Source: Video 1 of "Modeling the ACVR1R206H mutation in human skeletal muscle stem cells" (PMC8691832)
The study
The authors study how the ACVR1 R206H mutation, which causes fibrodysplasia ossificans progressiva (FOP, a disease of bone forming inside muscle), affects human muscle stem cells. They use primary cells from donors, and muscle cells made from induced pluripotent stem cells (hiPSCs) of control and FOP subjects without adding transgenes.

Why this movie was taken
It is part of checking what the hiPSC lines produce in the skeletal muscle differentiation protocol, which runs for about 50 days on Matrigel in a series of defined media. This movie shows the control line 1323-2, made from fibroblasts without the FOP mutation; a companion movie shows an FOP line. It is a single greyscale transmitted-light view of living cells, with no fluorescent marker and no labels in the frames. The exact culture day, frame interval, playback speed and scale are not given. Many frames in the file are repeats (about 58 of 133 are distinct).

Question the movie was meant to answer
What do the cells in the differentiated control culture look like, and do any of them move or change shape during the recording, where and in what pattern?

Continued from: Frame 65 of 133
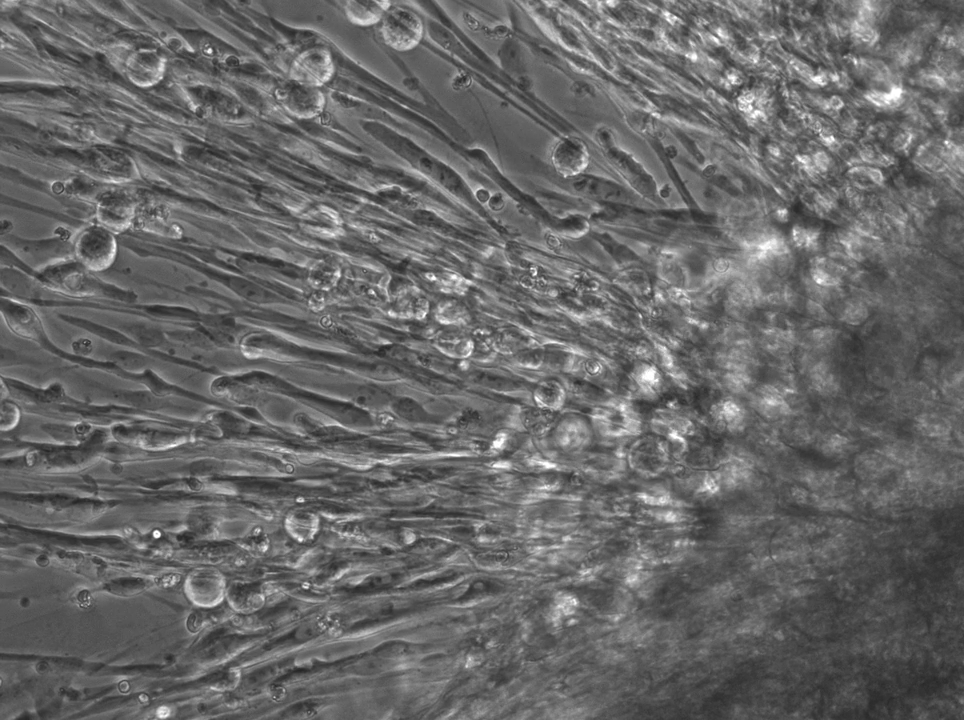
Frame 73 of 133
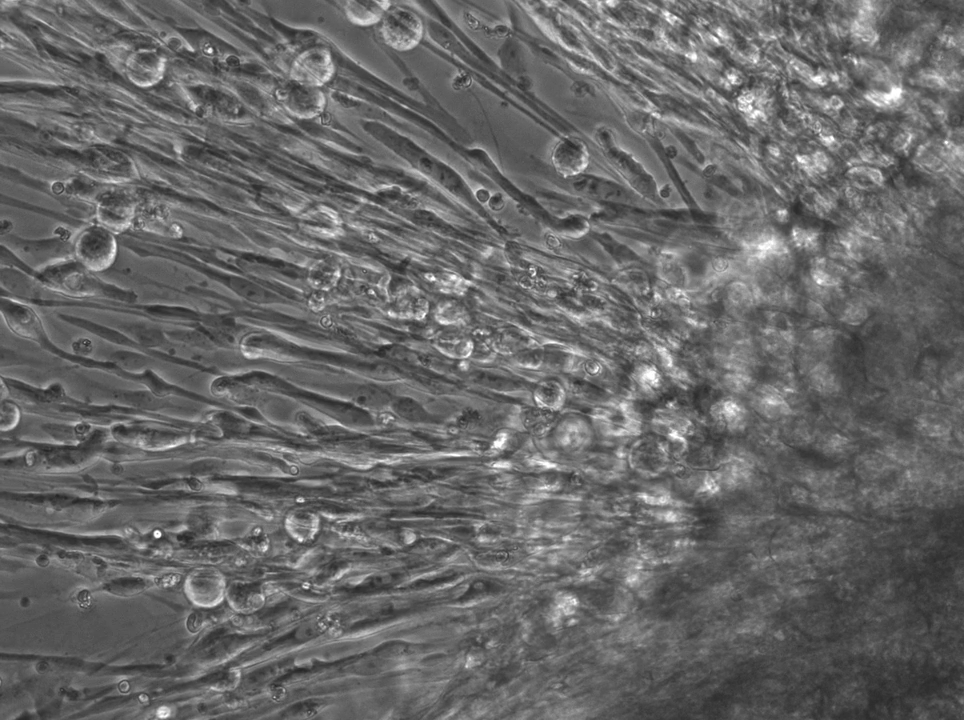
Tension near the mass is released while two fibres far from it contract and then relax. The second bundle slides back outward and its fibres look less sharply drawn, as expected when a pull from inside the mass ends. In the first bundle the small rounded cell returns nearly all the way toward the mass and the bright cluster settles at rest, so its large outward displacement was elastic and not a slip.

In the outlying culture, the fibre beside the paired rounded cells stays shortened, even a little more than before, through the middle of the interval and then lengthens. The fibre first seen to twitch, nearest the outer edge of the culture, shortens at this same mid-point and is largely relaxed by the end. The first fibre's longer shortening could be a sustained contraction or two twitches close together. The two outlying fibres have usually acted apart, so their overlap may be chance. By the end most tracked fibres are near resting length.

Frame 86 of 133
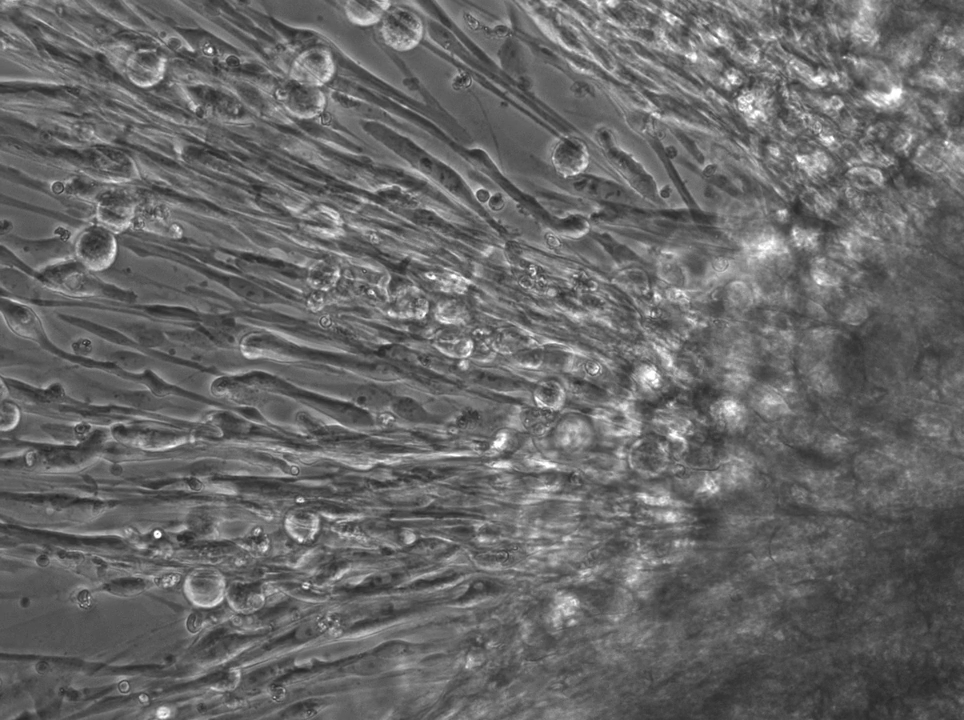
The second bundle twitches twice while the first rests. Its outer cells move toward the mass and its inner end moves outward, shortening the stretch between them by a little under 1%; it relaxes and then shortens again by the end. In the first of these contractions the bright rounded cell at the margin is drawn slightly outward, but in the second it is not, so the margin may be held by other fibres. Tissue far out, roughly in line with this bundle, moves inward with both, clearly in the second, again suggesting either one long fibre or two activated together.

Between these twitches the outlying fibre beside the paired rounded cells also shortens and lengthens once. Texture changes deeper in the mass may be buried fibres responding, or a change of height.

The first bundle's blunt-ended cell, small rounded cell and bright cluster stay within the background fluctuation. Its silence during activity next door shows that little force crosses between bundles and that the two can be activated separately.

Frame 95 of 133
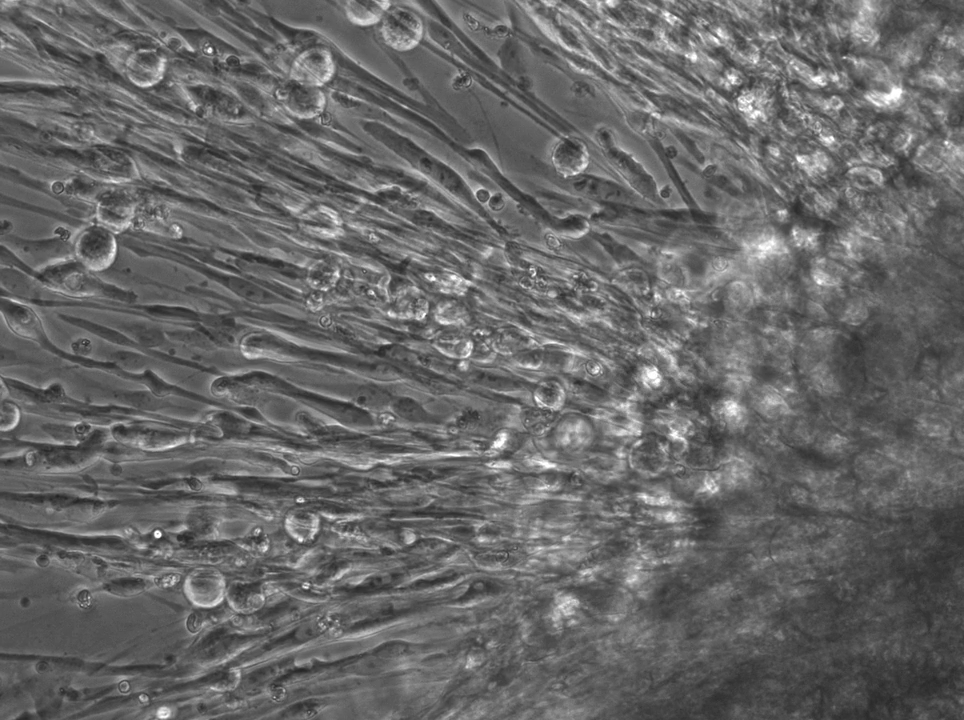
Cells at the mass margin are pulled strongly inward by the end of this interval, probably by a fibre shortening inside the mass. The bright rounded cell and the tissue around the mass-facing rounded cell move into the mass, farther than in any earlier inward pull, and another bright cell deeper in follows by less. The second bundle outside hardly follows, so its compliant tissue is being stretched, or the buried fibre ends at the margin.

Before this, the second bundle itself relaxed from its last twitch, and two outlying fibres shortened and released: the one beside the paired rounded cells, and one close to the upper part of the mass, whose cells moved outward and back. They act earlier than the margin pull, so they are probably separate sources.

The large blurred rounded cell, the bright cluster and the blunt-ended cell of the first bundle hardly move. The margin therefore responds to at least two kinds of force: inward from the mass here, outward when a neighbouring bundle contracts. No return is visible yet.

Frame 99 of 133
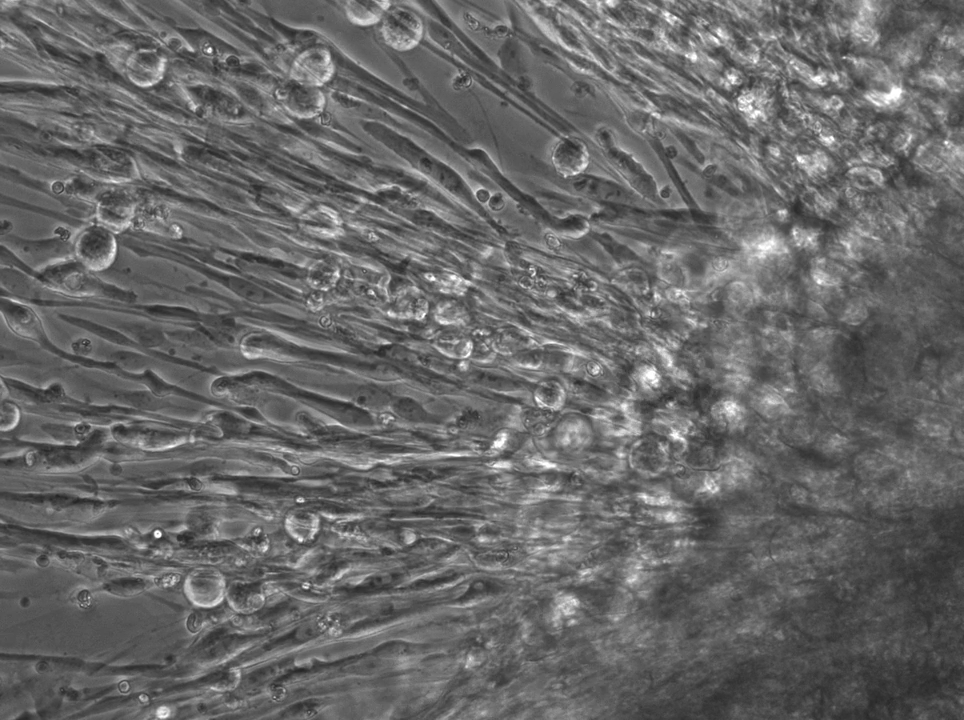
The buried fibre that pulled the margin inward has relaxed. The bright rounded cell and the tissue around the mass-facing cell move back outward by nearly the whole of their earlier displacement, and the bright cell deeper in returns by about half as much. Such a graded, reversible return is what elastic recoil of cells and matrix around a relaxing fibre would give, and it makes a slip at the margin unlikely. The small ring-shaped cell farther out on the second bundle moves only slightly, as it did during the pull.

The inner part of the second bundle shifts outward at the same time, which could be part of the same recoil or a weak pull of its own. Far from the mass, the outlying fibre beside the paired rounded cells shortens again, less than before.

The large blurred rounded cell and the bright cluster hold their places, so the first bundle remains at rest. Relaxation in one place and contraction in another again point to fibres with independent timing.

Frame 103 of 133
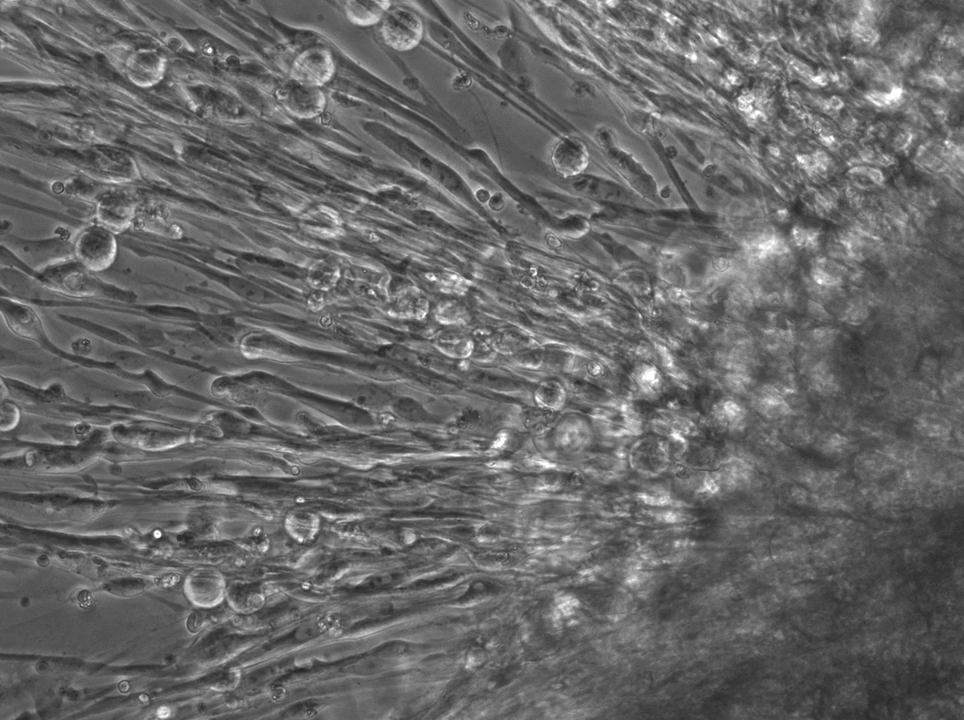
The second bundle is drawn toward the mass again. The slender fibres near its inner end, the cells lying among them and the small ring-shaped cell beside them all shift inward, most strongly close to the mass, and the fibres look darker and more sharply drawn, as when this bundle was last pulled in. Movement in one direction along the whole stretch fits a fibre inside the mass tightening the bundle, rather than a fibre in the bundle drawing its own ends together.

At the margin beside it, the mass-facing rounded cell shifts slightly outward and the large blurred cell's centre becomes dimmer and more broken up, while the bright rounded cell hardly moves. These cells may be squeezed or tilted as the tissue rearranges, and a height change could alter their contrast. Since the bright cluster and blunt-ended cell of the first bundle stay at rest, that bundle is not contracting with them.

The outlying fibre beside the paired rounded cells has lengthened again after its small twitch.

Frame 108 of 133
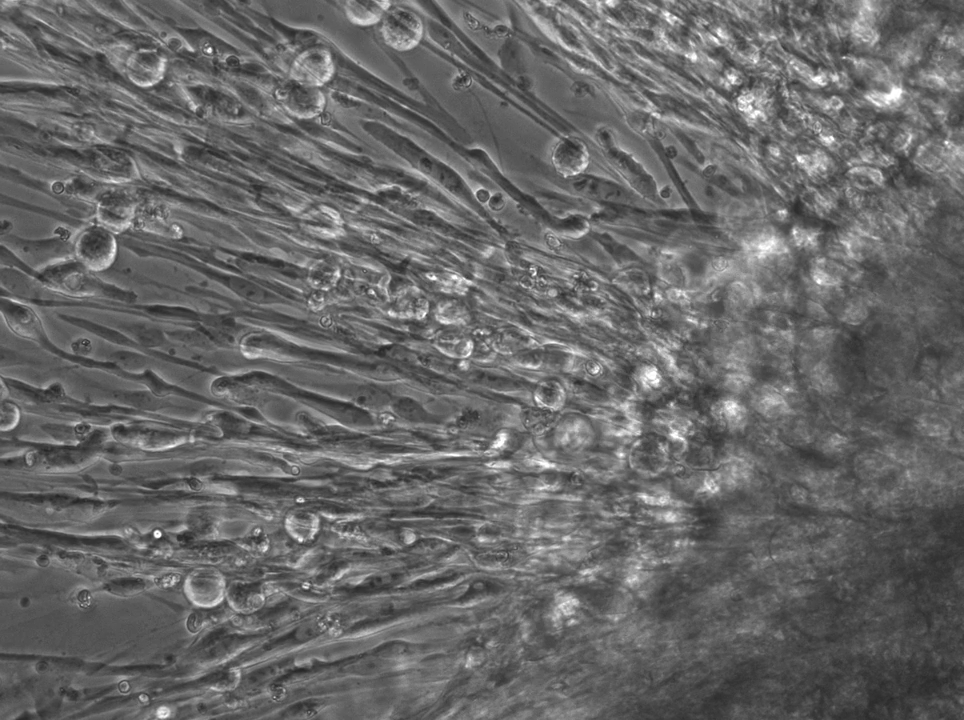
Pulls of two kinds meet at the mass margin. The bright rounded cell and the tissue around the mass-facing cell are drawn inward again, as when a buried fibre shortened earlier. Meanwhile the second bundle contracts along its own length: cells well out on it move farther toward the mass, and its inner end moves slightly outward. The small ring-shaped cell beside it also shifts outward, so it is probably following that inner end or recoiling from the last pull. This bundle is therefore not simply relaxing; the uniform inward pull has given way to shortening between its ends.

The outlying fibre beside the paired rounded cells shortens as well, and tissue far out in line with the second bundle moves slightly inward. Several fibres acting close together may reflect shared excitation, but each has also acted alone.

The large blurred rounded cell, the bright cluster and the blunt-ended cell of the first bundle hardly change position, so that bundle remains at rest although its neighbours are loaded.

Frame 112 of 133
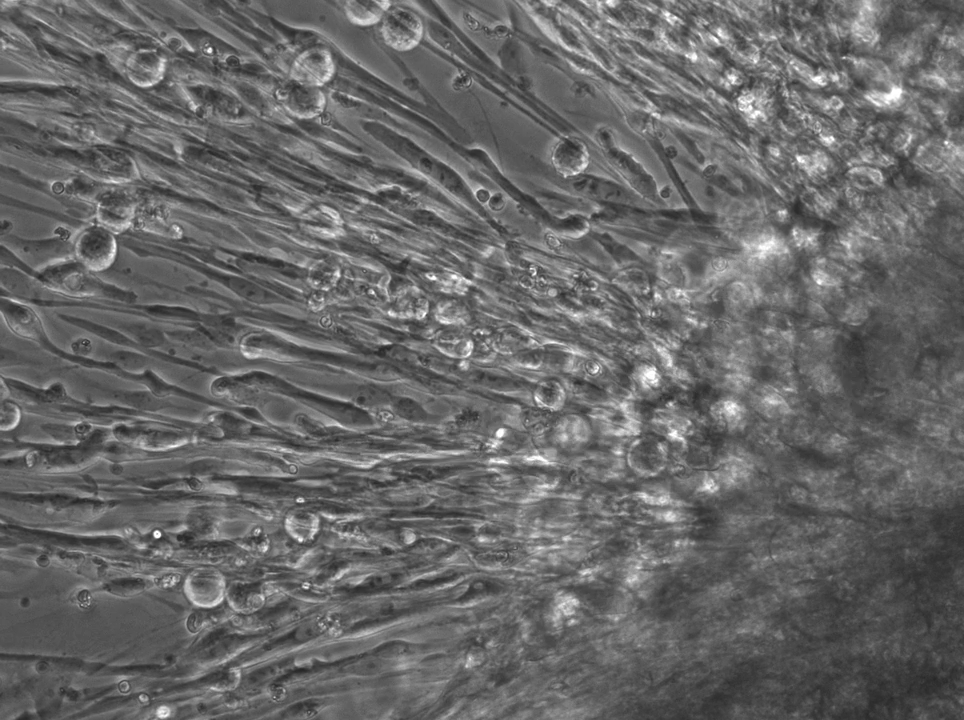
The first bundle contracts again after a long rest, with its greatest displacement so far near the mass. The blunt-ended probable myotube at the outer end moves inward, while the small rounded cell along the bundle, the bright cluster, the bright matrix or cell edges and the large blurred rounded cell all move outward. The stretch between blunt-ended cell and cluster shortens by about 1.3%, most of it in the outer part. Force generated inside the bundle explains this; recoil after release in the mass would not bring the outer cell inward.

The inner tissue also swings sideways, carrying the large rounded cell with it, and the cluster is compressed to a compact spot. The force may be off-centre, or the bundle may straighten as it shortens. A rounded ring-shaped cell farther toward the mass looks sharper, probably from tilt or height.

The second bundle stays shortened, and tissue far out in line with it moves inward, so the two bundles overlap here. Neighbouring granular and clear-edged cells barely move, which rules out drift.

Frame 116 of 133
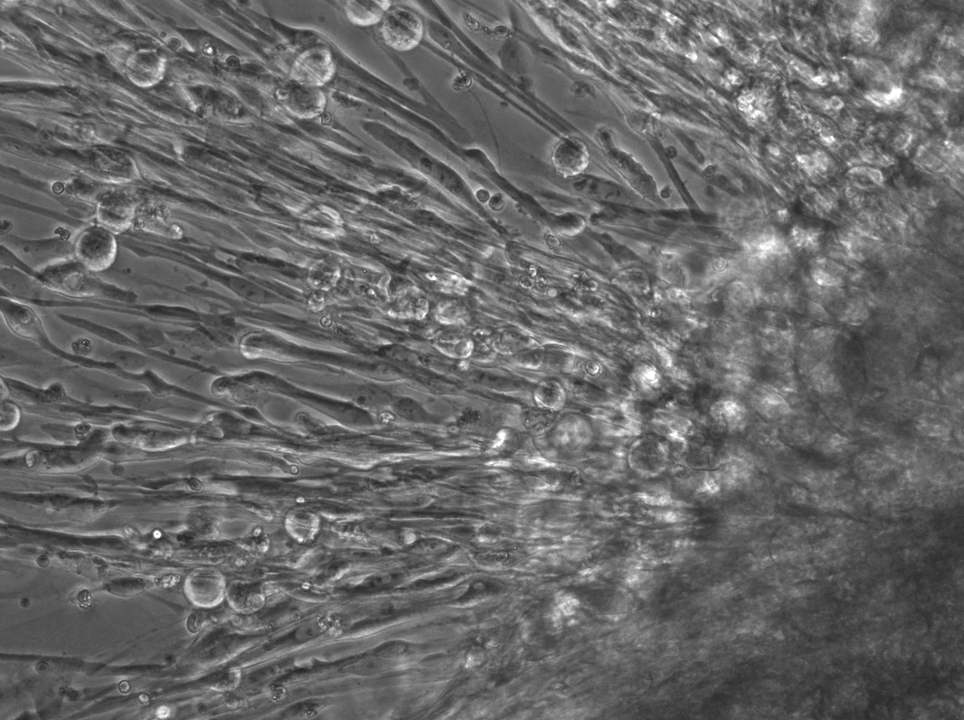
A long, blunt-ended probable myotube close to the mass contracts for the first time. Its swollen, mass-facing tip pulls back along the cell by about a fifth of the tip's width, and the slender body behind moves with it by progressively less. The small ring beside the tip and the large rounded cell nearby stay in place, so this fibre shortens freely at one end. A free, retracting tip is the most direct view of contraction in the movie, and shows that stillness until now did not mean this cell lacked working machinery. Cells near the upper part of the mass shift inward at the same time, so a second fibre there may be changing tension.

The first bundle relaxes meanwhile. Its bright cluster, bright edges and small rounded cell move back toward the mass, the blunt-ended cell moves back out, and the large blurred rounded cell recovers more than half its displacement. Their shared reversal fits elastic recoil. The second bundle remains drawn in, so its contraction is longer than a brief twitch.

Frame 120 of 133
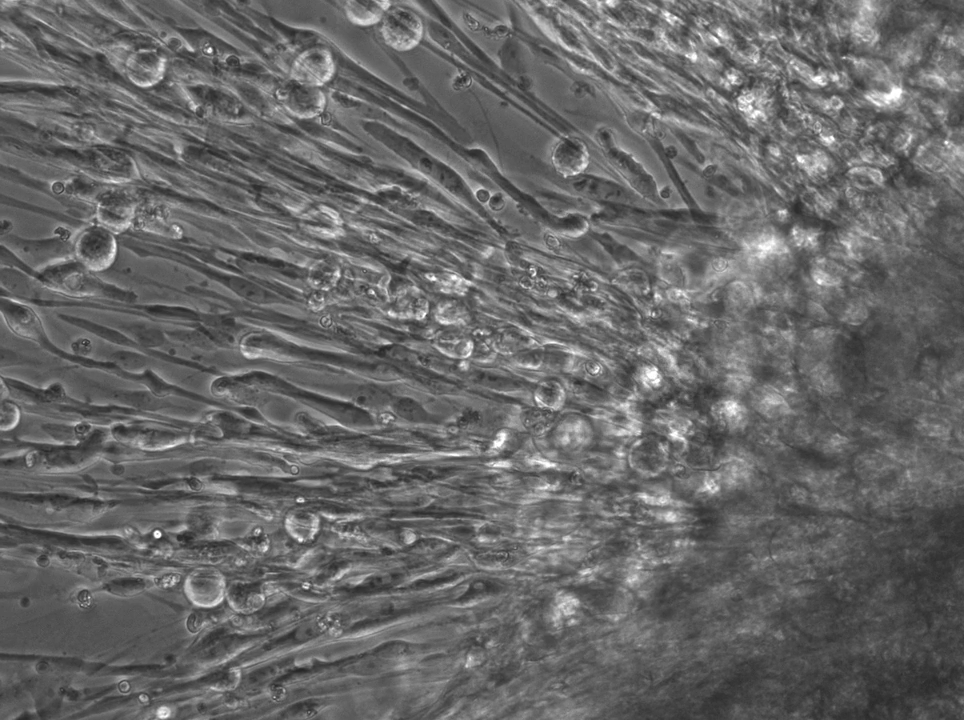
The blunt-ended myotube relaxes: its swollen tip slides back almost to its resting place, completing a full contraction and return. The matrix or neighbours it adheres to probably stretched as it shortened and now pull it out again.

At the mass margin a buried fibre is probably contracting. The bright rounded cell and the tissue around the mass-facing cell are drawn inward again, the bright cell deeper in follows by less, and the small ring-shaped cell outside by less still. Force that fades outward through compliant tissue fits a source inside the mass.

The second bundle slackens a little from its long contraction, and the first completes its recovery, with the bright cluster longer in shape and the blunt-ended outer cell back at rest. The large blurred rounded cell shifts slightly inward, either from that recovery or with the margin pull. Relaxation of three fibres alongside contraction of another again favours separate activation. No return of the margin pull is visible yet.

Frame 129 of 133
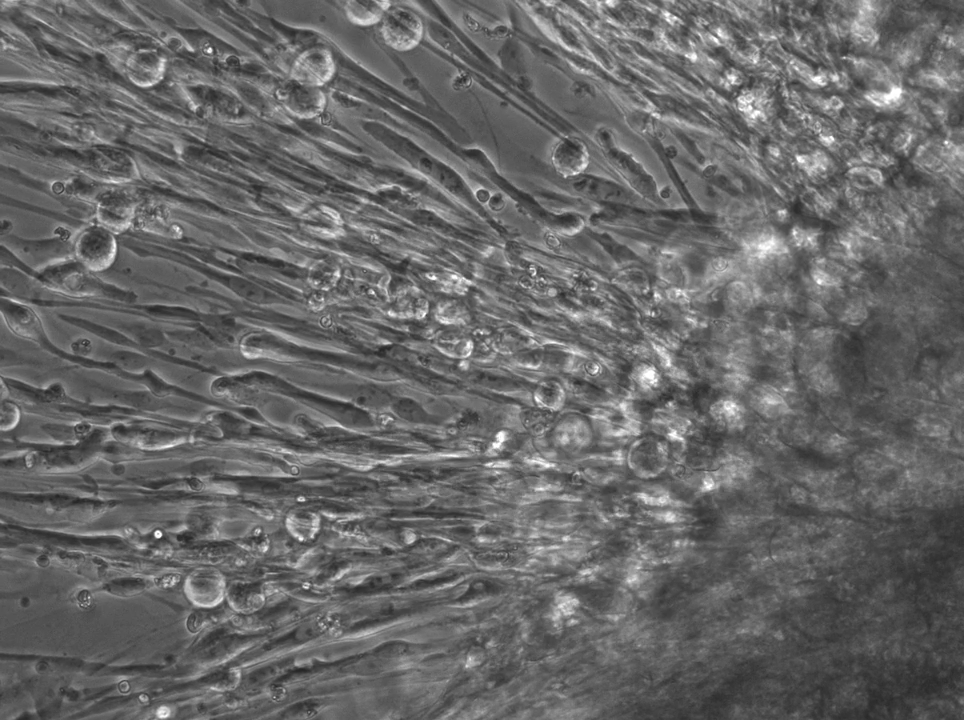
The blunt-ended myotube near the mass contracts a second time, pulling its swollen tip back slightly farther than before. By the same point the second bundle has shortened again, its outer cells moving inward and its inner end outward, and tissue far out in line with it has moved inward as well. The inward pull on the margin released in steps: the bright rounded cell went partly back first and is now displaced outward with the bundle's inner end.

The first bundle takes part only partially. The bright cluster moves outward and looks more compact, and the large blurred rounded cell shifts slightly outward, but the blunt-ended outer cell and the small rounded cell do not move inward. A weaker pull near the mass, or the neighbouring bundle's force passing through the margin, could explain this; the sharper ring-shaped cell there may reflect tilt or height.

Several fibres are active together here, as has happened before, but this is not a common beat, because many probable myotubes stay still. No return is visible.

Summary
The culture is an aligned sheet of slender cells and probable myotubes whose bundles converge on a dense, multilayered mass. Several fibres shorten and relax, repeatedly and locally. An outlying fibre lengthened by frame 9 and twitched by 18. A second outlying fibre twitched by 26, and again by 43, 65, 86, 95, 99 and 108. The first bundle contracted by frame 30: its blunt-ended outer cell and the bright cluster near the mass moved toward each other. It did so again, more strongly, before 43, by 52 and by 112, by 1 to 1.5% of its length, and recovered each time. Another part of this bundle was pulled outward by 60 and 65. A second bundle shortened by 52, twice by 86, from 108 to 116 and by 129. Buried fibres pulled the mass margin inward by 43, 95, 108 and 120. A blunt-ended myotube near the mass retracted its swollen tip by 116, relaxed by 120 and retracted again by 129. The file contains only about 31 truly new images, so events can be ordered but their durations and rates cannot be given.

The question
The movie answers this well. The control culture contains long, nearly parallel cells, blunt-ended probable myotubes, attached rounded cells and a dense mass (frame 1). Some fibres change length: their two ends approach each other (frames 18, 30, 52, 112), or a free tip pulls back (116, 129), and they return (22, 35, 56, 120). Still cells beside them rule out drift. The pattern is scattered and mostly asynchronous, with no culture-wide beat, and many probable myotubes never move. Spontaneous myotube contraction is the best explanation; similar transgene-free human cultures also contract on their own (PMC9189389). Fusion, sarcomeres, calcium and real rate cannot be judged here.

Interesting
First, most fibres have their own timing. The first bundle was silent while the second twitched (78, 86), and the reverse held at 30 and 39. Yet both contracted at 52 and 112, and tissue far out moved with the second bundle nearly every time. Independence is fairly certain; whether the overlaps are chance, coupling or shared drive is not. Calcium imaging with displacement tracking would test it. Neurons can arise beside contracting myotubes in some human stem cell cultures (PMC4672046), so a nicotinic blocker and tetrodotoxin would also help.

Second, the blunt-ended myotube near the mass was still until frame 112 and then contracted twice. Stillness therefore does not show immaturity, and other silent cells may be resting or held isometrically by adhesion. Confidence is high for the movement and low for the reason. Electrical stimulation or caffeine, then myosin heavy chain and α-actinin staining, would help.

Third, rounded cells on the margin do not simply copy the twitches. Between frames 30 and 39 their altered contrast persisted while the first bundle relaxed and contracted again. A slower tension or a height change may lie beneath them. Confidence is low; confocal stacks during contraction would distinguish these.

